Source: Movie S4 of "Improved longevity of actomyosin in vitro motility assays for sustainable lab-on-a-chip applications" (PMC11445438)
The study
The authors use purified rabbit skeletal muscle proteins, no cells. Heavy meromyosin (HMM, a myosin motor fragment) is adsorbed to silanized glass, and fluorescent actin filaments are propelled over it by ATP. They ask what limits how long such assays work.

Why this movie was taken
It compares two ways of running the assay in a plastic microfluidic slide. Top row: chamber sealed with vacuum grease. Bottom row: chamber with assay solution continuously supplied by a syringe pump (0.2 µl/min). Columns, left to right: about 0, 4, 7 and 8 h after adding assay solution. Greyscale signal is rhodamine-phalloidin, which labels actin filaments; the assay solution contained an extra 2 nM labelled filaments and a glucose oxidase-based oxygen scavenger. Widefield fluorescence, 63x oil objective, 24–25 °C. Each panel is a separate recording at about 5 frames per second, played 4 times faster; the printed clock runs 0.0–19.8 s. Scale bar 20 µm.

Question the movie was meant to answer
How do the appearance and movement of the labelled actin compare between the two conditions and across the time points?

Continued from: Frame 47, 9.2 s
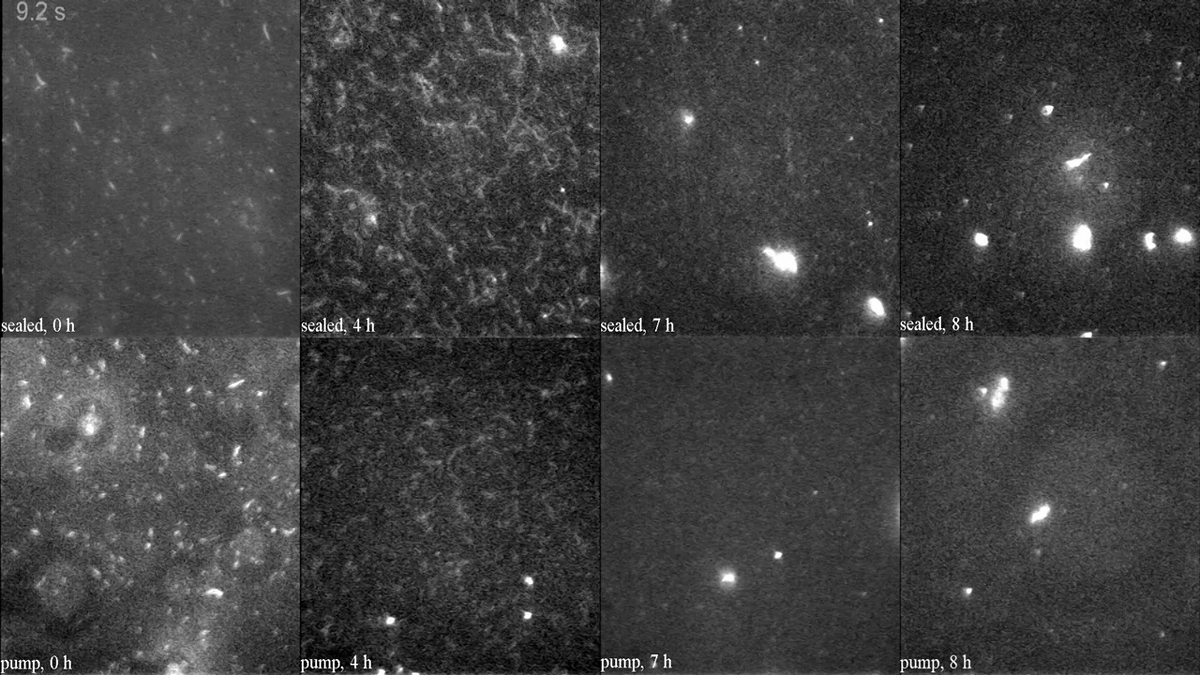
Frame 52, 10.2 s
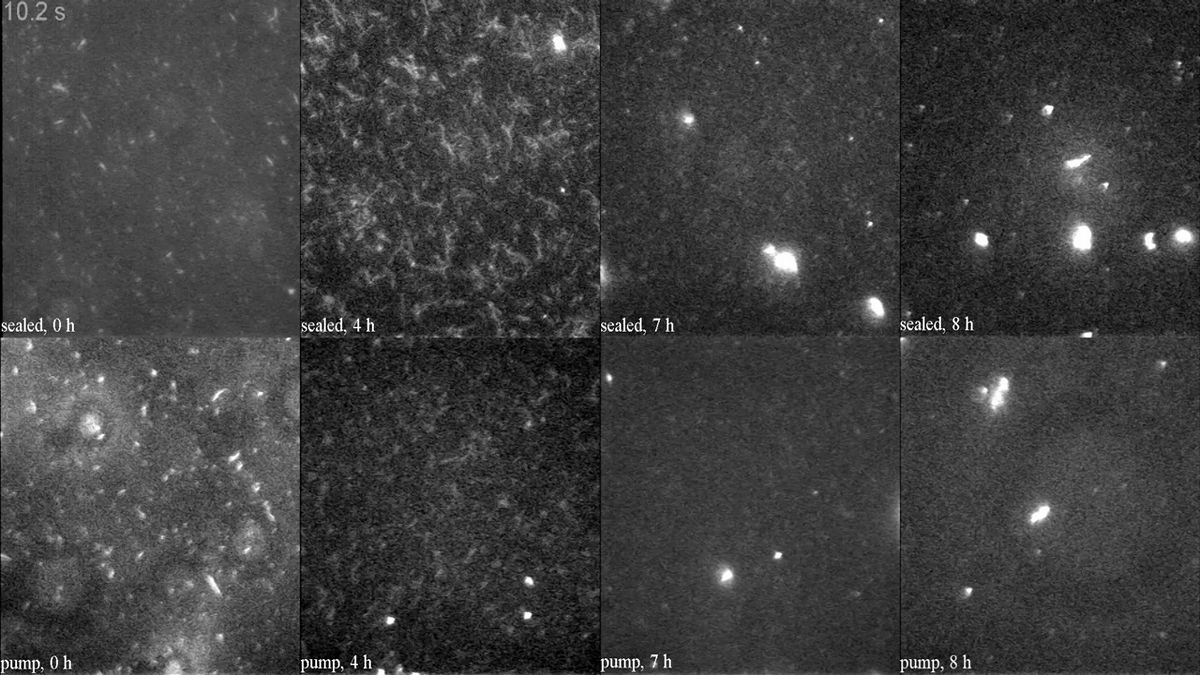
HMM motors are still propelling actin in both fresh chambers. An upper pumped 0 h filament moves along its axis by about a body length, curving as it turns, which is clear gliding. The arc near the pumped chamber's lower edge closes to a compact spot by about 9.6 s, then extends as a steep rod heading back the way it came. Its total label hardly changes, so none of it was lost. It made a hairpin turn: HMM can drive a filament in only one direction along its length, so reversing its course means bending its tip round. The sealed filament that had swung flat also shrinks to a compact spot.

In the sealed 4 h mat, the bright spot with its arching strand holds until about 9.6 s, then breaks into scattered points and loose strands, so that gathering was temporary. Another star-like spot nearby disperses within about 0.4 s. One small point on the right stays fixed throughout, as a stuck aggregate would.

The thin curved pumped 4 h filament is lost among faint, shifting ones. The larger pumped 7 h clump moves on along its arc by about 1 µm, still rotating counterclockwise. The other late clumps stay anchored, with slight flexing of the large sealed 7 h clump's protrusion.

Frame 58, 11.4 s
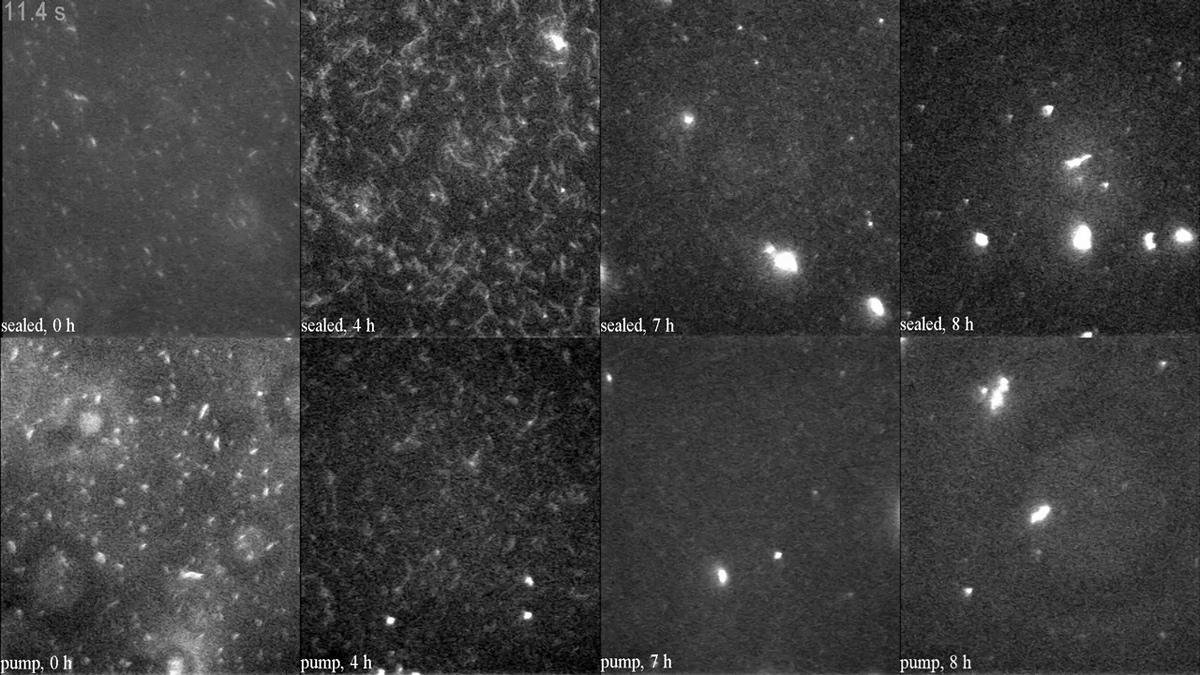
HMM motors are still gliding actin in both fresh chambers. The upper pumped filament keeps moving steadily along its axis by about a body length, while a bright spot nearby never shifts, so working motors and stuck actin coexist on this surface. The steep rod near the lower edge turns nearly flat by about 10.8 s, then glides along its new axis without slowing, so the hairpin turn cost it no grip. The sealed filament that had shrunk to a spot briefly reopens into a short rod, so its actin was not lost.

In the left part of the sealed 4 h mat, a bright point appears within a diffuse tangle by 10.4 s and holds its place for about a second while surrounding strands rearrange. It outlasts most crossings, so it is probably a small aggregate, either landing from solution or gathered against stuck heads. The large upper clump there tilts and spreads slightly.

Pumped 4 h filaments still shift, and a few crossing strands become discernible. The larger pumped 7 h clump now moves back against its earlier direction, nearly 2 µm along the far side of its arc, and rotates by about 65°. Steady flow would not carry it back, so a tethered aggregate pushed by the heads beneath it is a better guess; other late clumps hold.

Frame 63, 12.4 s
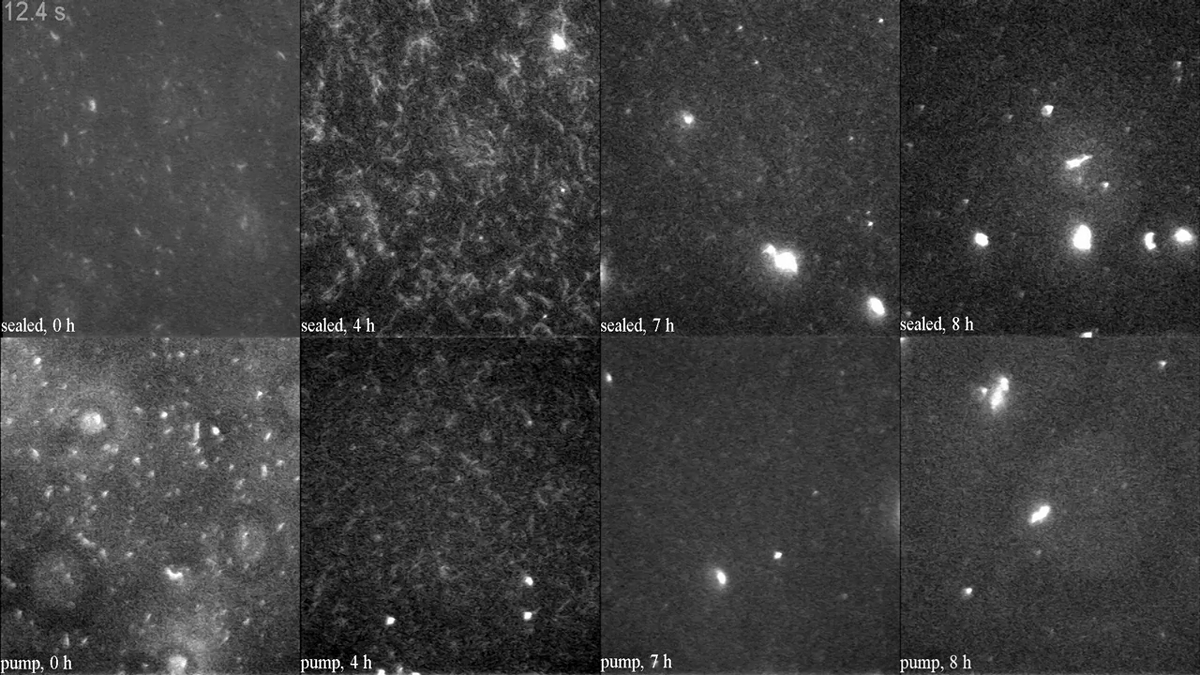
HMM motors are still gliding actin in both fresh chambers. A sealed 0 h filament in the upper part advances steadily, in similar steps from frame to frame, while turning from nearly flat to steep. The pumped rod near the lower edge also moves at a fairly even pace along its axis, about 7 µm in the second, then bends as the interval ends. Such continuous travel suggests heads along the filaments are still cycling with ample ATP.

In the left tangle of the sealed 4 h mat, the bright point dims by about 11.8 s but a faint spot stays in place. Much of its brightness was therefore probably transient filament overlap around a small stuck core. From about 12.0 s, strands beside it gather into a ragged line that lasts to the end, perhaps aligned by motors or collisions; bundling is unproven.

The pumped 4 h strands also shift, and a brief star-like crossing disperses by about 12.2 s. The larger pumped 7 h clump curves round the end of its arc, about 1 µm, with less rotation than before. The upper pumped 8 h clump flexes in place; other late clumps hold.

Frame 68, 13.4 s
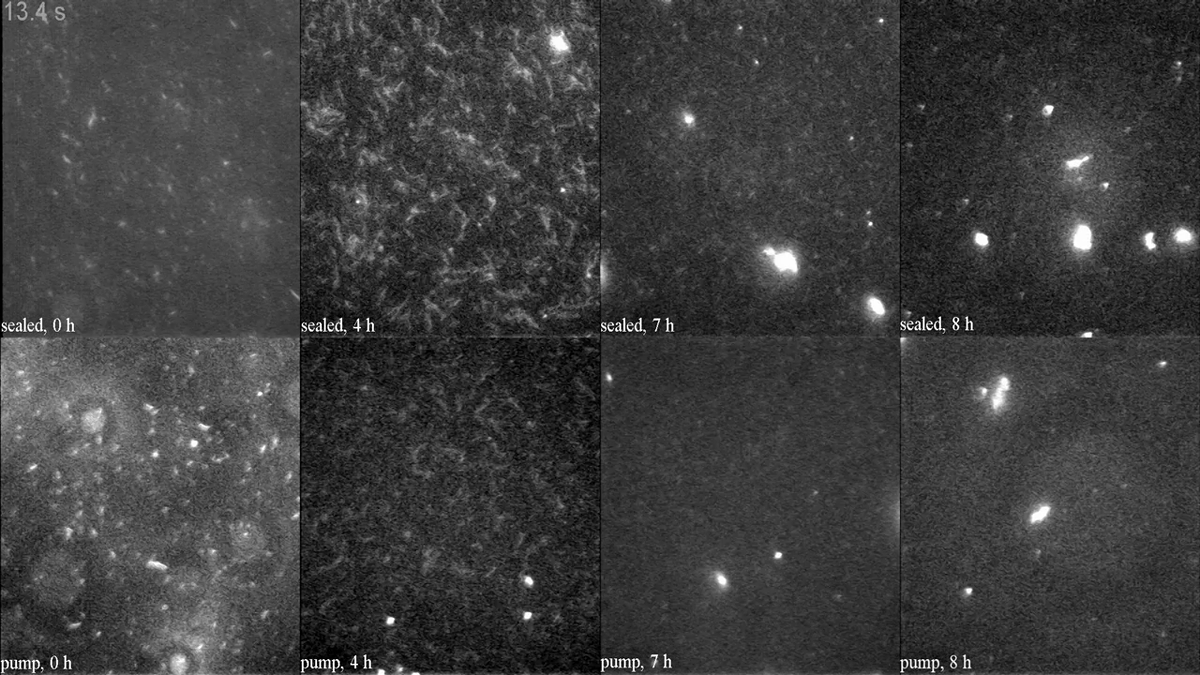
HMM motors are still driving actin in both fresh chambers. The pumped filament near the lower edge, bent at the end of the last interval, straightens by about 12.8 s, then glides on by nearly a body length while turning flatter. Its bend was therefore another temporary turn or buckle. In the upper part of the sealed chamber, a compact spot lengthens into a steep rod with little net travel, probably as motors draw out a curled or partly held filament.

In the sealed 4 h mat, the ragged line on the left frays after about 12.8 s and ends as a loose tuft, so it was passing alignment rather than a bundle. A bright point at its lower end lasts about 0.6 s, then fades. The fixed point within the tangle sharpens again without moving while strands rearrange around it, strengthening the case for a small stuck actin aggregate.

The pumped 4 h filaments keep rearranging, with several curved strands discernible by 13.4 s. The larger pumped 7 h clump slows and starts back toward its original place, moving less than 1 µm; other late clumps stay anchored.

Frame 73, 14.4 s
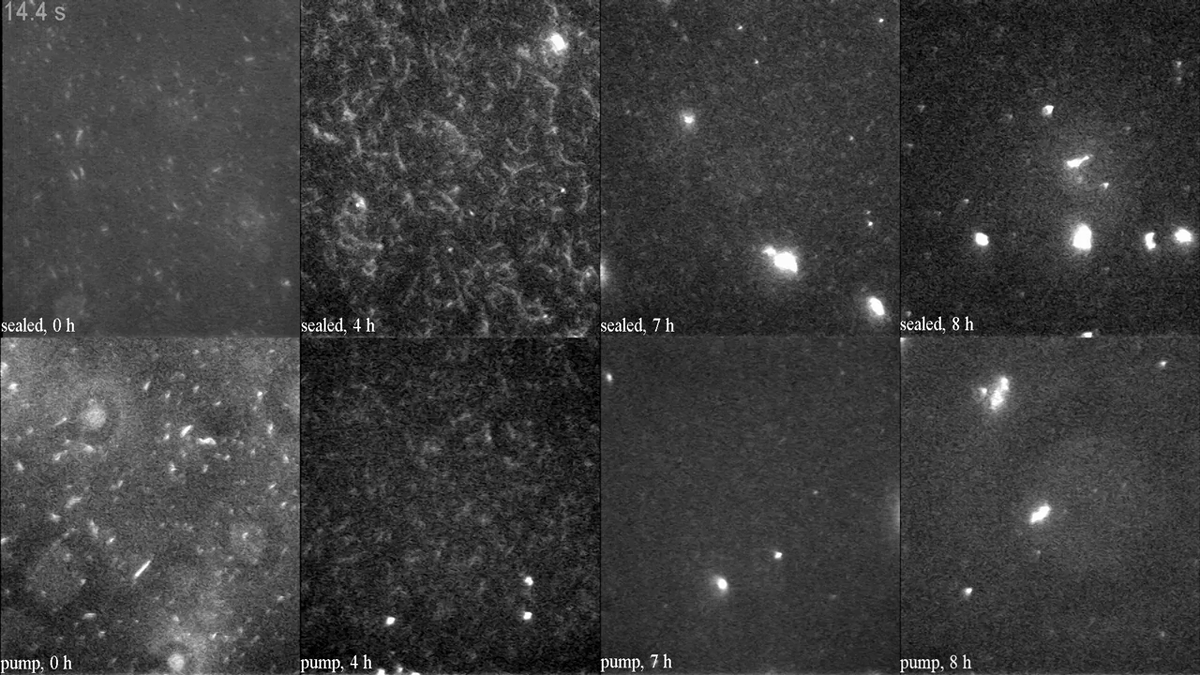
HMM motors keep actin moving in both fresh chambers. The pumped filament near the lower edge glides on by most of a body length, about 6 µm, while turning from nearly flat to a slope of roughly 45°. It arches at 13.8–14.0 s and straightens again, so its tip led and the rest followed through a curve rather than the whole rod pivoting on a single hold. Two filaments higher up draw close together, and one bends by 14.4 s.

In the sealed 4 h mat, the fixed point within the left tangle brightens and widens from 13.6 s without moving, as strands below it rearrange into loops. More filament overlap around a small stuck core would explain this; lasting growth is unproven. Above it, the loose tuft becomes a thick, short line by 14.0 s, then begins to thin, again suggesting passing alignment.

Pumped 4 h strands fade back into faint, shifting texture. The larger pumped 7 h clump moves about 1.6 µm farther toward where its travel began, nearly closing a loop, while its neighbour stays fixed. The upper pumped 8 h clump flexes; other late clumps hold.

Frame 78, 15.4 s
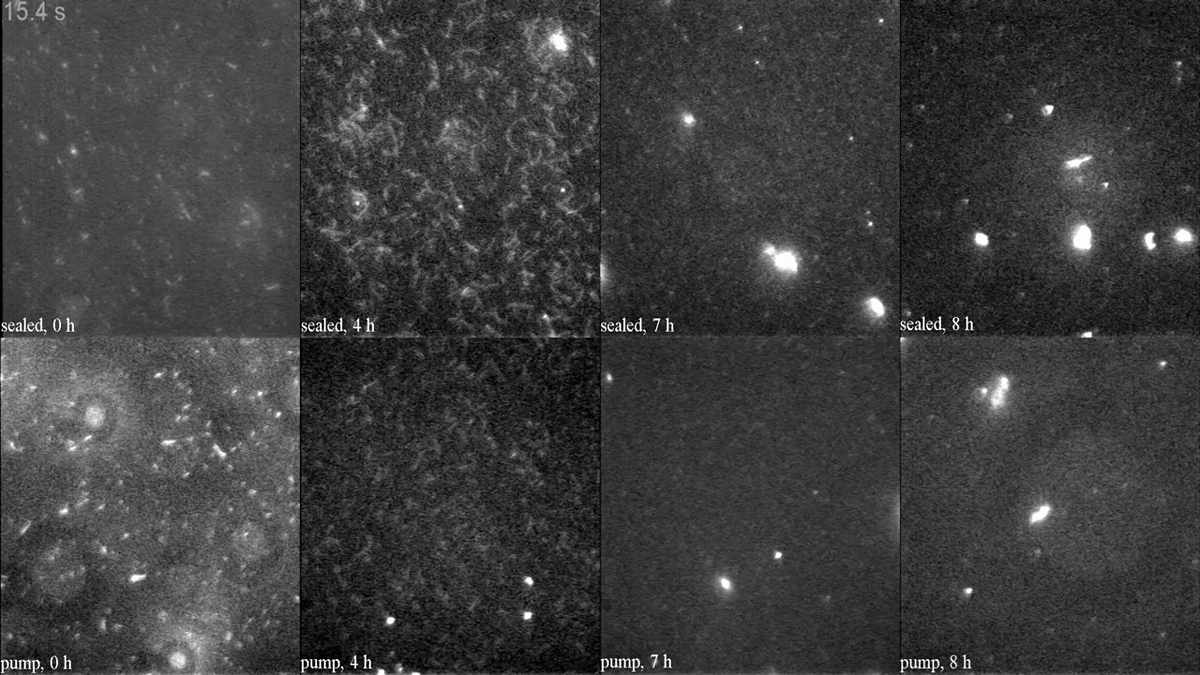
HMM motors are still gliding and steering actin in both fresh chambers. Near the sealed 0 h chamber's right edge, a compact spot opens into a flat rod within about 0.2 s, then advances steadily by about a body length. In the pumped chamber, the filament near the lower edge glides down its slope, closes to a compact spot by about 15.0 s and starts to lengthen the opposite way by 15.4 s. Its total label stays the same throughout, so it did not leave the surface or drift out of focus. Its leading tip bent back in a second hairpin turn, with the body following. The two filaments above it separate again, so they had merely met.

In the sealed 4 h mat, label forms a small ring around the fixed point on the left from about 15.0 s. Filaments probably curl around or loop from this stuck core, though defocus could add a halo. The thick line above it becomes a bright junction, then a loose tuft.

Pumped 4 h strands shift faintly. The larger pumped 7 h clump completes a loop about 3.5 µm across and sets off along the same curve again, in the same sense. Repeated one-way circling favours motors driving a tethered aggregate over Brownian jostling; other late clumps stay anchored.

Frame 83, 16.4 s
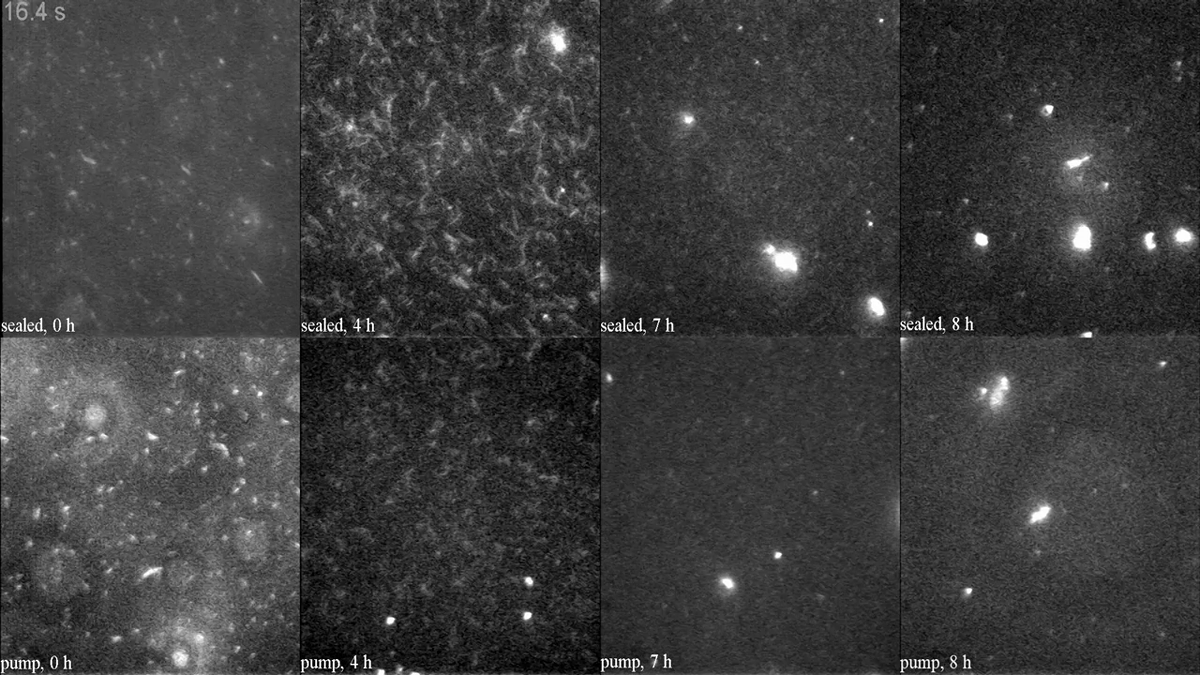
HMM motors are still steering and gliding actin in both fresh chambers. The flat filament near the sealed 0 h chamber's right edge bends by 15.6 s, lies on a slope of about 45° by 16.0 s, and keeps its pace along the new axis, travelling more than its length over the second. It turned through a curve rather than tumbling, so its leading tip probably caught heads on a new course. In the pumped chamber, the filament leaving its hairpin turn opens into a rod by 15.8 s and glides on by about 6 µm, slightly bowed by 16.4 s, so heads held it through the turn.

In the sealed 4 h mat, the ring around the fixed point stretches at 15.6 s, opens into a tuft by 16.0 s and disperses, leaving a dim spot in place. This favours filaments looping briefly past a small stuck core over a defocus halo or growing aggregate. Above it, a straight strand appears at 16.0 s, then strands meet at a bright junction.

Pumped 4 h strands still shift faintly. The larger pumped 7 h clump moves about 1 µm along its second loop, still turning the same way, and the upper pumped 8 h clump flexes; other late clumps hold.

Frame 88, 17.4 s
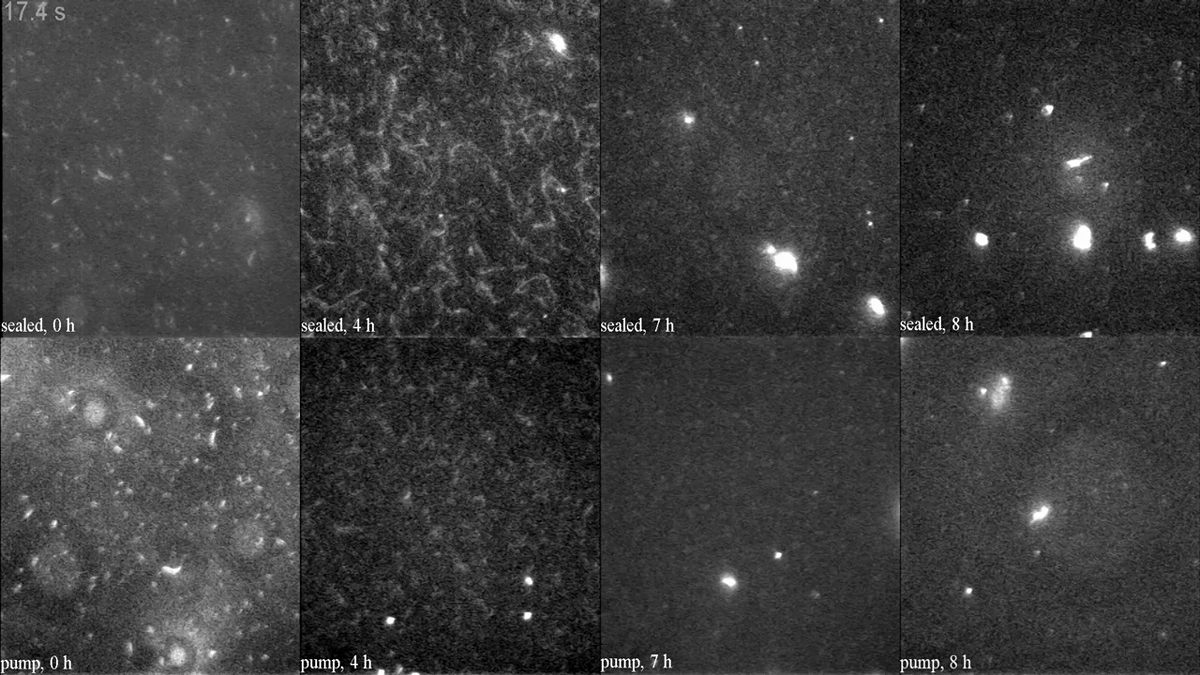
HMM motors are still steering and gliding actin in both fresh chambers. The filament near the sealed 0 h chamber's right edge travels on by more than a body length, at an undiminished pace, while its axis tilts through upright. Another farther left lies steep at 16.8 s, then flattens into a shallow curve by 17.4 s. The filament near the pumped chamber's lower edge advances about a body length along a flattening axis and ends bowed into a shallow U as its tip enters a new turn, so many heads are probably still pushing along it.

In the sealed 4 h mat, the bright junction on the upper left breaks up by 16.8 s, and a long wavy line then forms beside it and lasts to the end. Filaments have probably aligned or been drawn out there; bundling is unproven. The left tangle's fixed point stays dim and in place. On the right, strands gather into a loop beside another fixed point, perhaps partly held there.

Pumped 4 h strands remain faint and mobile. The larger pumped 7 h clump edges on around its second loop, rotating slowly in the same sense, and the upper pumped 8 h clump flexes, as before; other late clumps hold.

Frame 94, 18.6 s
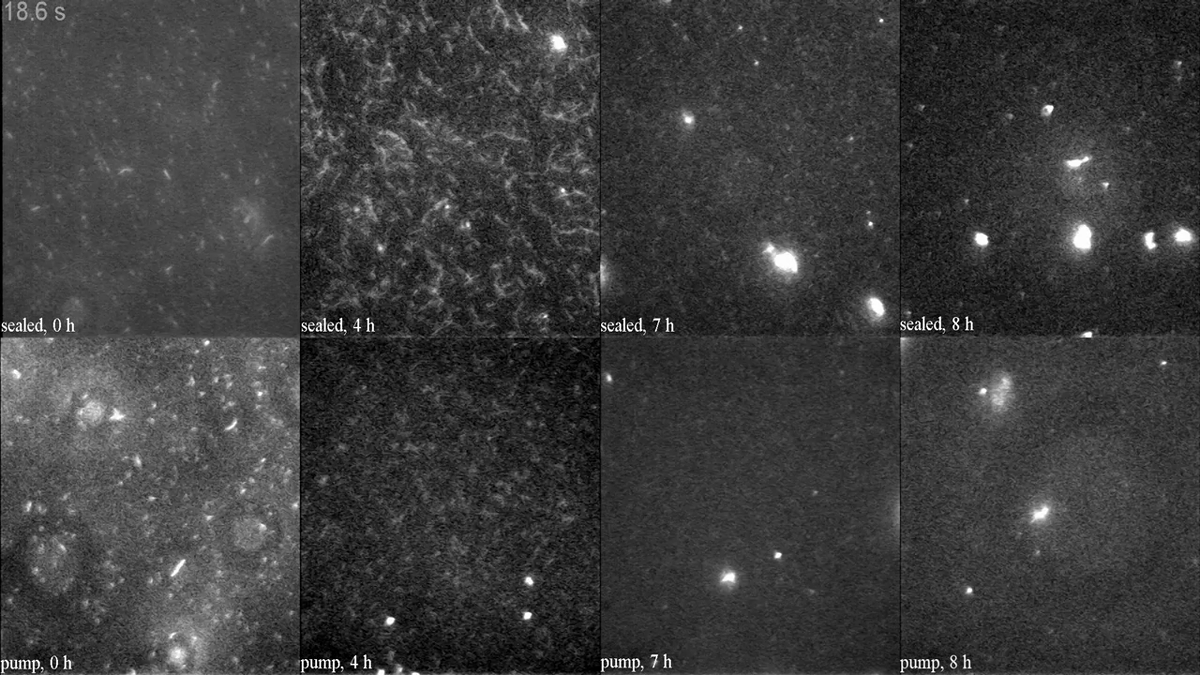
HMM motors are still gliding actin in both fresh chambers. The filament near the sealed 0 h chamber's right edge advances steadily by more than a body length while its axis tilts from steep toward flat, so many heads are probably still cycling along it. The pumped filament that ended as a shallow U closes to a compact form by about 18.0–18.2 s, then extends into a steep rod by 18.6 s, heading back down. With its label preserved, this is a third hairpin turn rather than a release: its net travel is small because it reverses course. Such tight bends probably arise when the freely searching tip catches heads far off the old axis.

In the sealed 4 h mat, the wavy line on the upper left breaks up by 17.8 s. To its right, strands gather into a fan-like tuft that arches from about 18.0 s and persists to the end, probably another temporary alignment. Several small points sharpen in the middle and left; some hold their place for 0.4 s or more, perhaps small stuck aggregates or overlapping filaments.

Pumped 4 h strands remain faint and mobile. The larger pumped 7 h clump moves about 1.4 µm farther along its second loop, rotating as it goes; the other late clumps stay anchored, with slight flexing.

